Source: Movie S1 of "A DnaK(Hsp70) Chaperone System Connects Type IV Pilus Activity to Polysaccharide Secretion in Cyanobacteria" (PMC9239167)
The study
The authors work with the filamentous cyanobacterium Nostoc punctiforme, in which specialised filaments called hormogonia glide over surfaces using type IV pili and deposit a polysaccharide. They use genetics, protein interaction tests and microscopy to ask whether a DnaK (Hsp70)-type chaperone and its DnaJ-type partner proteins have a role in hormogonia.

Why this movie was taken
It is part of the basic description of strains with in-frame deletions of dnaK1 (a DnaK-type chaperone gene) or dnaJ3 (a DnaJ-type co-chaperone gene). It is a time-lapse motility assay, used alongside colony-spreading assays on plates. Three greyscale transmitted-light panels, side by side and labelled: wild type (left), dnaK1 deletion (middle), dnaJ3 deletion (right). Filaments appear dark on a light background; there is no fluorescent marker. The printed clock runs from 00:15 to 17:45 min:s over 71 frames, which works out to about 15 s per frame. Scale bar 200 µm, in the left panel.

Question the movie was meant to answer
How do filaments of each deletion strain move, singly and in aggregates, compared with the wild type?

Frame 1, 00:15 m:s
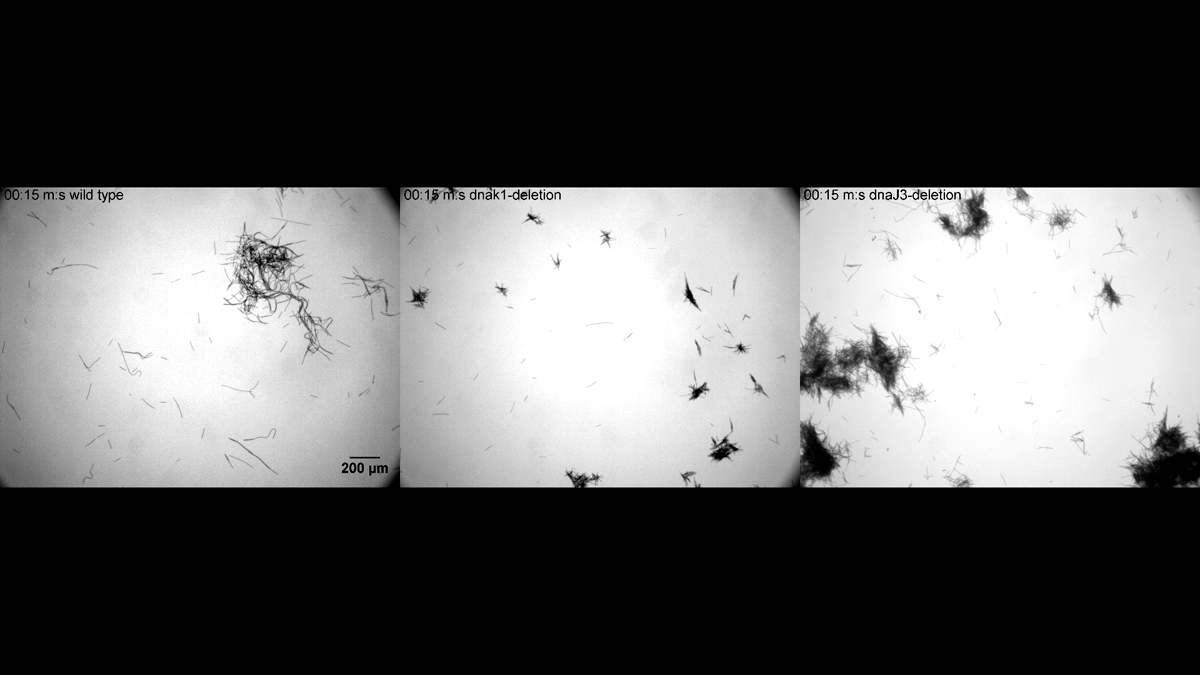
Nostoc punctiforme hormogonia are chains of small cells that glide as one unit. Earlier work places type IV pilus machines in rings at the poles of each cell, next to the cell junctions. Pili that extend, attach and retract pull the filament along its long axis, and secreted polysaccharide helps it to grip the surface and neighbouring filaments. Because many cells pull together, the chain needs its motors to be active and working in the same direction. DnaK-type chaperones use ATP to bind and remodel client proteins, and DnaJ partners deliver clients and stimulate that ATPase; removing dnaK1 or dnaJ3 tests whether such a pair supports this motility.

All three strains have formed filaments, both single and aggregated, but their aggregates differ. Wild-type filaments curve and run side by side in bundles, forming an open, looped network with a long trailing arm, as expected if motile filaments slide along one another. The dnaK1-deletion filaments sit in small, compact clumps with straight ends sticking out, and the dnaJ3-deletion filaments in dense, fuzzy masses, some much larger. These mutant clumps may be filaments that stick together without gliding apart, but one frame cannot show movement, and uneven starting density could contribute.

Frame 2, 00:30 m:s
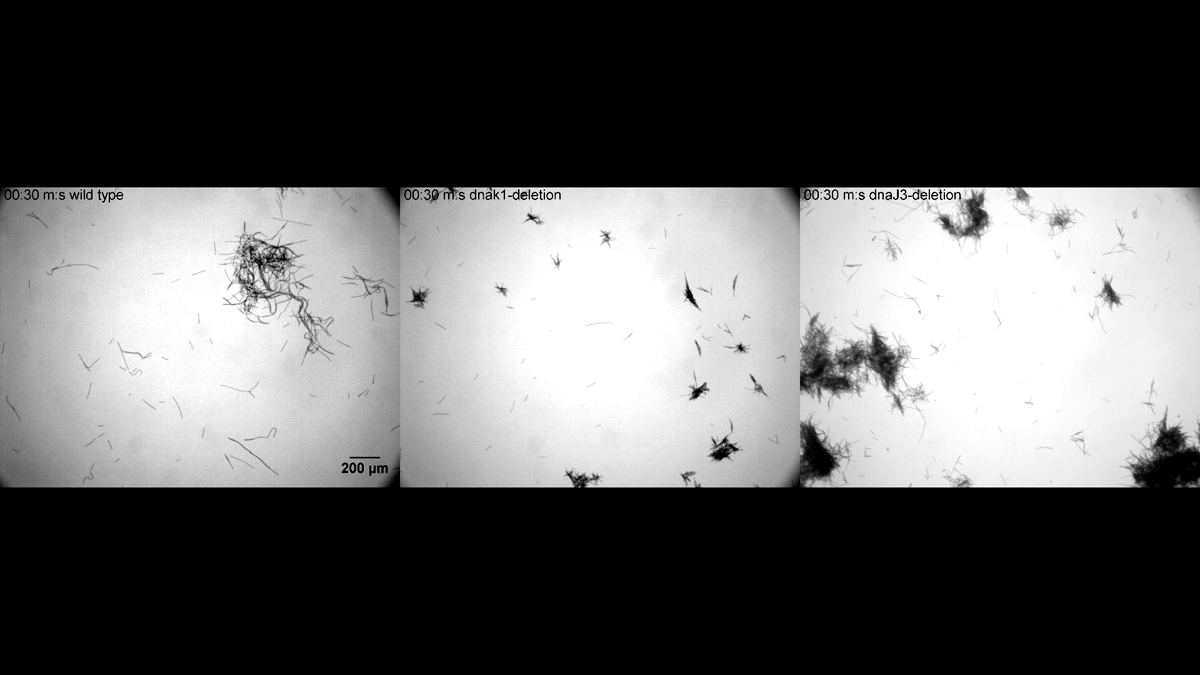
Most wild-type hormogonia are already gliding. In a group of crossing filaments, a straight one that met an S-curved neighbour end to end has slid along its own length, opening a small gap. The shift is roughly 10 µm in 15 s, or about 0.6 µm/s. Most other wild-type singles have also slipped, typically by about 4 µm, almost purely along their own axes and in differing directions, which argues against drift or a moving stage. This fits pilus motors along each chain pulling the same way, although the pili themselves are not visible. The differing speeds may mean that some chains have fewer motors pulling together, or a poorer grip on the surface. The large looped network keeps its overall layout, with only slight shifts at its free ends.

In the dnaK1 and dnaJ3 deletion strains, singles shift by no more than about 1 µm, and the aggregates show no clear displacement. The strains therefore already differ, but one 15 s interval cannot tell lost motility from a pause.

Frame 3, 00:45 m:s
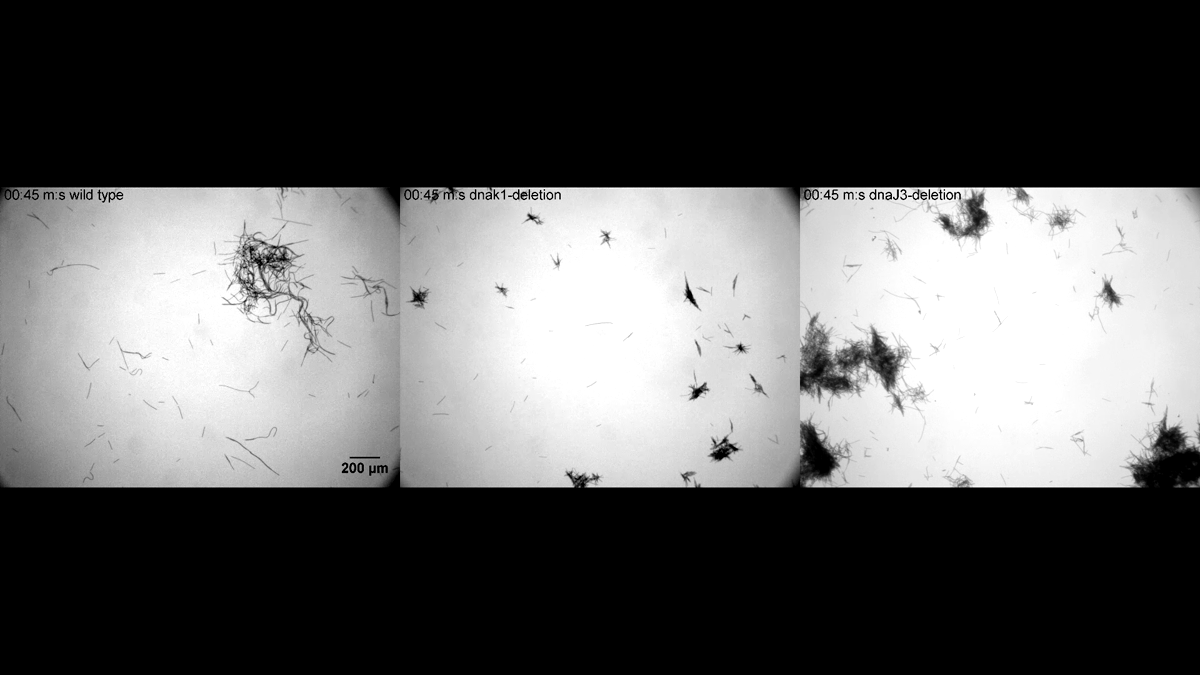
Wild-type hormogonia are creeping along their own axes, in the network as well as singly. Several free tips at the edge of the looped network and at the end of its trailing arm reach up to about 10 µm farther out, while the arm keeps its shape. Below it, a long filament and its thin neighbour have each slipped by about that much, in opposite directions. Drift would carry them the same way, so each chain is probably driven by its own pilus motors, with each filament setting its own direction. Most wild-type singles keep moving at the pace of the previous interval, a few micrometres in 15 s and along their axes, so this is steady gliding and not isolated jumps. The minority that hold position may be paused or poorly attached.

The dnaK1 and dnaJ3 deletion filaments and clumps show no clear displacement. Their stillness over two intervals is suggestive, but too brief to separate lost motility from pausing.

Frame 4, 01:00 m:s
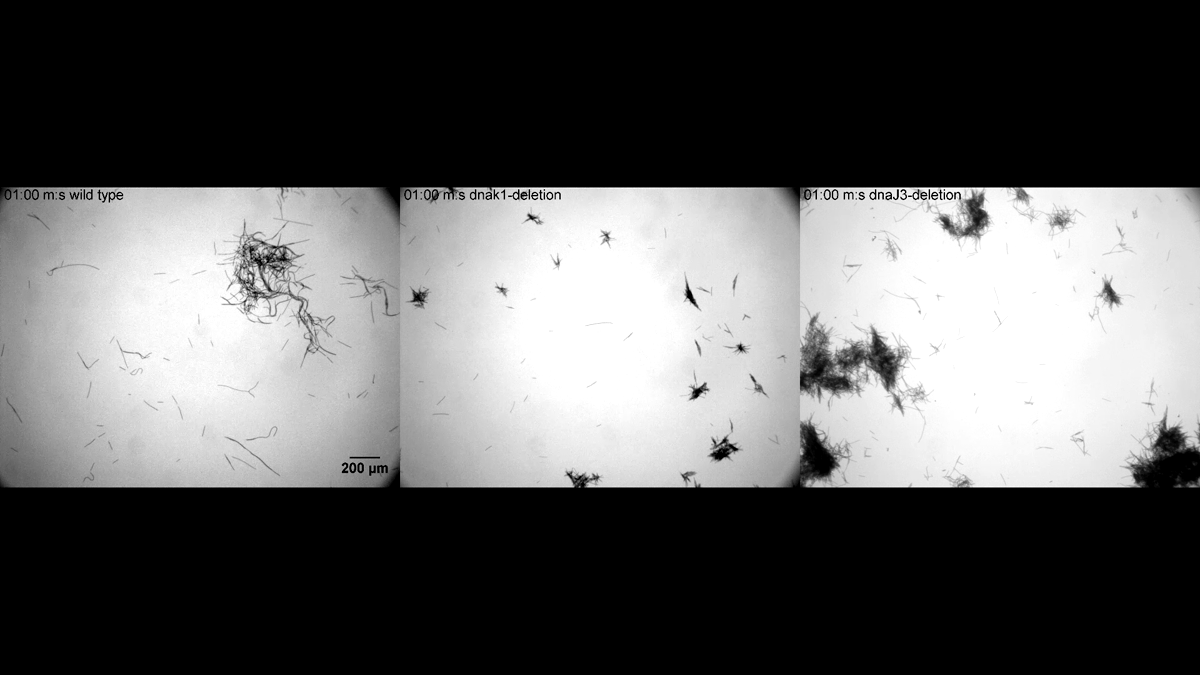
The dnaK1-deletion filaments produce no detectable gliding. Singles, V-shaped pairs and starburst clumps keep their positions, and over this first minute the filaments projecting from the clumps keep their lengths and angles. At the roughly 0.6 µm/s of the fastest wild-type gliders, a filament would have travelled about 27 µm in the 45 s seen so far, whereas the dnaK1-deletion singles have moved less than 2 µm.

Their stillness could mean that the pilus motors are missing or inactive, that they have nothing to grip, that cells in a chain pull against one another, or that filaments are stuck too firmly to slide; the images cannot separate these. The dnaJ3-deletion masses and singles also hold their arrangement, consistent with the two proteins serving a shared function, though not proof of it.

Wild-type hormogonia keep gliding at an unchanged pace. Their singles have moved about 14 µm on average since the start and some more than 20 µm, nearly all along their own axes, while the looped network and its arm still keep their layout. Wild-type gliding is therefore slow but persistent, and a longer view is needed to see what it does to the aggregate.

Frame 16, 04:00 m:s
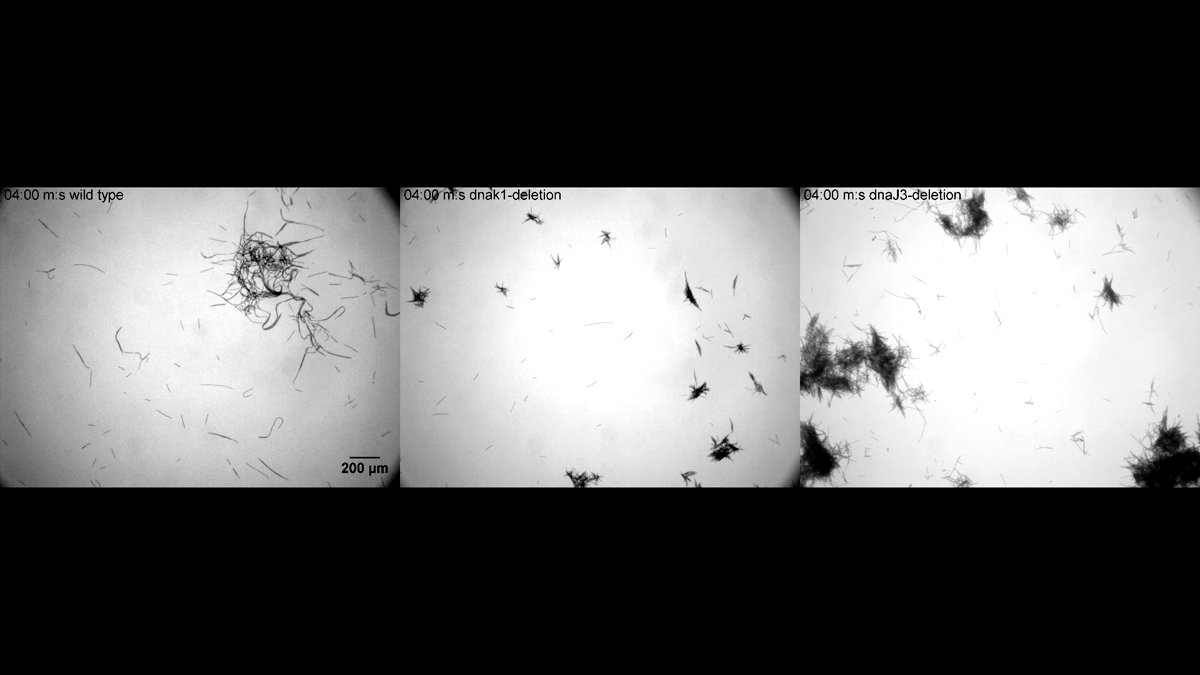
Wild-type hormogonia have kept gliding and have remodelled their network, so the brief shifts noted earlier were part of sustained motility. Filaments at the network's edge and the end of its arm now reach outward by roughly 100 µm, or about 0.5 µm/s on average, close to the first estimate. The two long filaments below the network have slid apart along their own axes, which stage drift cannot explain.

Inside the network, filaments have gathered into thicker bends and a broad U-shaped bundle, while spaces have opened around them. This suggests that gliding filaments align and follow one another, probably aided by shared polysaccharide, which is unlabelled here. The hairpin beside the arm has advanced bend-first, probably pushed by its trailing segments.

The dnaK1- and dnaJ3-deletion singles still hold their positions over three minutes, making ordinary pausing an unlikely explanation. Their clumps also stay where they are, but some dnaK1-deletion clumps have begun to change shape: a spindle-shaped one has lengthened by about 10 µm and the arms of a starburst have shifted. This is far slower than wild-type gliding. Filaments in contact may be sliding weakly along one another, or a strained clump may be relaxing. Both proteins therefore appear necessary for effective gliding of lone filaments, but the failing step remains unknown.

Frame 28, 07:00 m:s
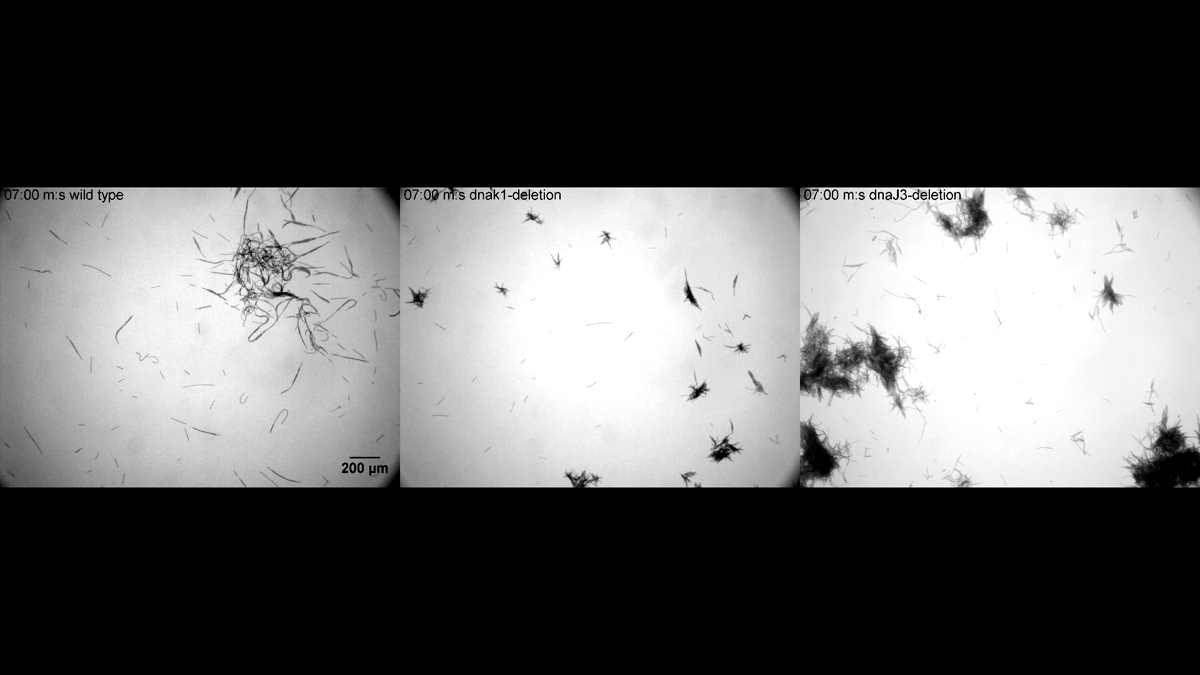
Wild-type hormogonia are now dispersing from the aggregate as well as rearranging within it. The dense core has loosened, and many filaments and tapered bundles point outward around it. A filament that joined the end of the arm has slid away along its own axis, leaving a clear gap, so adhesion between wild-type filaments is reversible.

The broad U-shaped bundle has drawn into a narrow hairpin whose bend has advanced roughly 130 µm, and the hairpin beside the arm has gone about 90 µm, or 0.5 to 0.7 µm/s. This supports trailing cells pushing a flexible bend forward. Meanwhile filaments have packed into a thicker, darker strand at the core's base, so aligning and separating go on together.

In both deletion strains the clumps stay in place and release no filaments, but they are slowly rearranging. dnaK1-deletion spindles have lengthened by another 10 to 15 µm, a dnaJ3-deletion clump has pushed out tapered lobes by up to about 20 µm, and a small dnaJ3-deletion bundle has stretched by roughly 25 µm. The change runs along the filaments' axes at about 0.1 µm/s, so filaments lying side by side are probably sliding past one another. Lone filaments do not glide; on one side of the dnaK1-deletion field the singles and a clump shift a few micrometres together, which looks passive. Some pulling force may therefore survive where filaments touch, although relaxation of strained filaments could also open the clumps.

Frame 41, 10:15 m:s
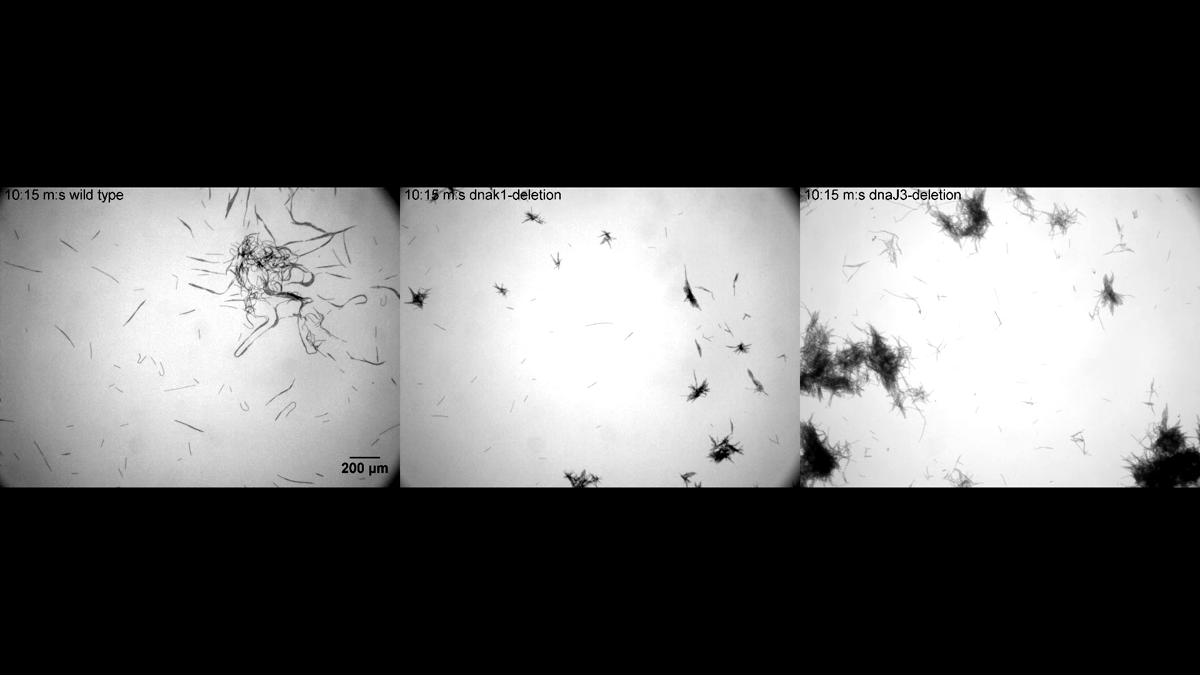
Wild-type hormogonia keep spreading radially, with groups of filaments travelling as units. Tapered bundles on the core's outer flank, away from the arm, have advanced outward, one by roughly 90 µm, while others above the core have joined into long, branching streams. The large hairpin's tip has gone about 145 µm, still near 0.7 µm/s. Its base has barely moved while its limbs lengthened, so filament is being fed in from the network, which supports the bend being pushed from behind. Inside the core a wide space has opened, and curved bundles now sweep into the dark strand at its base, probably because filaments follow shared tracks or polysaccharide. Isolated filaments move too: a hooked one has advanced bend-first, so crowding is not required.

The dnaK1- and dnaJ3-deletion singles remain in place after ten minutes, which strengthens the case for a lasting failure of gliding. Their clumps, however, keep opening without travelling. The upper end of a large dnaK1-deletion spindle has reached about 35 µm farther out, near 0.2 µm/s, and a dnaJ3-deletion clump covers nearly a tenth more area as its petal-like lobes lengthen and its dense centre thins. Movement that depends on contact suggests that the pilus motors are not wholly lost and that neighbours may supply a grip the bare surface lacks, but this is a guess.

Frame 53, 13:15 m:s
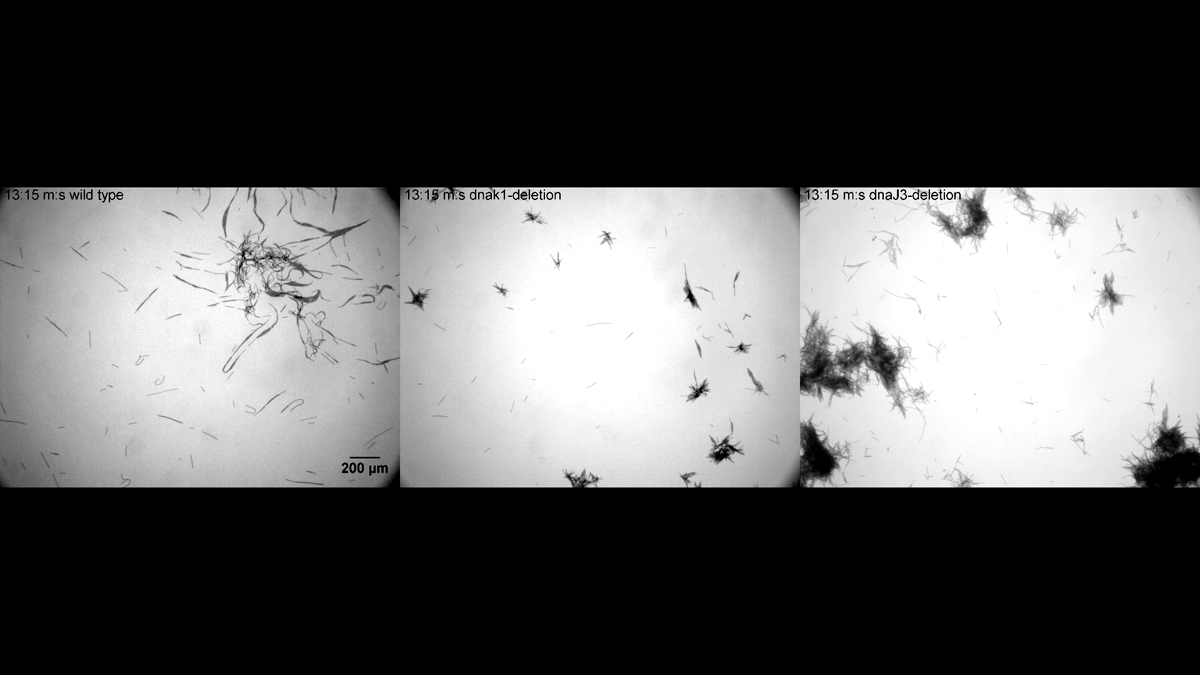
Wild-type hormogonia are sorting themselves into thicker bundles while the links between those bundles break. Above the core, branches have converged into a thick stream whose tip has advanced roughly 95 µm (about 0.5 µm/s), and inside the core filaments have packed into broad tapered bundles with larger spaces between them. The curved bundle that bridged one such space has parted into separate limbs, showing that cohesion can be lost even inside dense groups.

The large hairpin's tip has gone about 130 µm, still near 0.7 µm/s, although gaps have opened along its limbs. This qualifies the earlier idea of filament fed in from the network: shorter chains next to the bend can probably drive it by themselves. The hairpin beside the arm has separated from its trailing bundle and advanced only about 50 µm, perhaps because it lost pushing partners or some cells pull in opposition.

The dnaK1- and dnaJ3-deletion singles remain in place, so their gliding has not recovered after thirteen minutes. Their clumps still extend, but more slowly: two dnaK1-deletion spindles gain only about 6 µm each, and the dnaJ3-deletion clump spreads by about 5% in area. Filaments that have slid nearly to the ends of their neighbours would have little left to pull on, and a relaxing clump would slow too.

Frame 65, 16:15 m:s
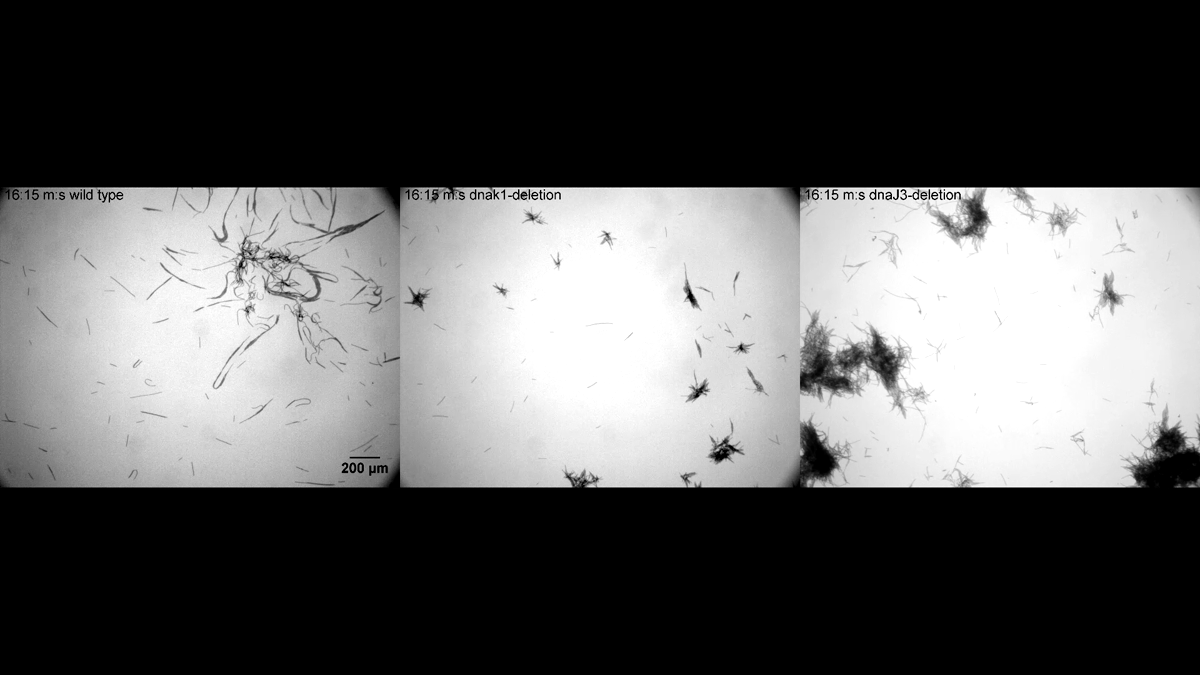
Wild-type hormogonia are turning as thick, cohesive bundles. Beside the core, the tapered front of the thick bundle at its base has advanced by more than 100 µm and swung around, forming a broad U-shaped bend that sweeps back toward the network until its tip meets another bundle there. Filaments probably align on contact and follow the leaders around the turn, while shared polysaccharide holds them together. The separate tapered bundle inside this bend has meanwhile collapsed into a small star-shaped tuft. A once straight bundle above the core has curled into a hook, so gliding groups can also change course.

The large hairpin has advanced another 125 µm or so, still about 0.7 µm/s, and a thick segment of its limb has moved a similar distance the same way. It therefore now travels largely as a unit rather than being fed from the network, supporting propulsion by the chains within it. Outer bundles still move away, and the arm's end has loosened, yet small knots persist in the core, perhaps because opposing filaments trap one another.

The dnaK1- and dnaJ3-deletion singles show no displacement. Their clumps keep spreading slightly without dispersing: arms of dnaK1-deletion clumps gain about 10 to 15 µm, and the dnaJ3-deletion clump widens by about 6% in area.

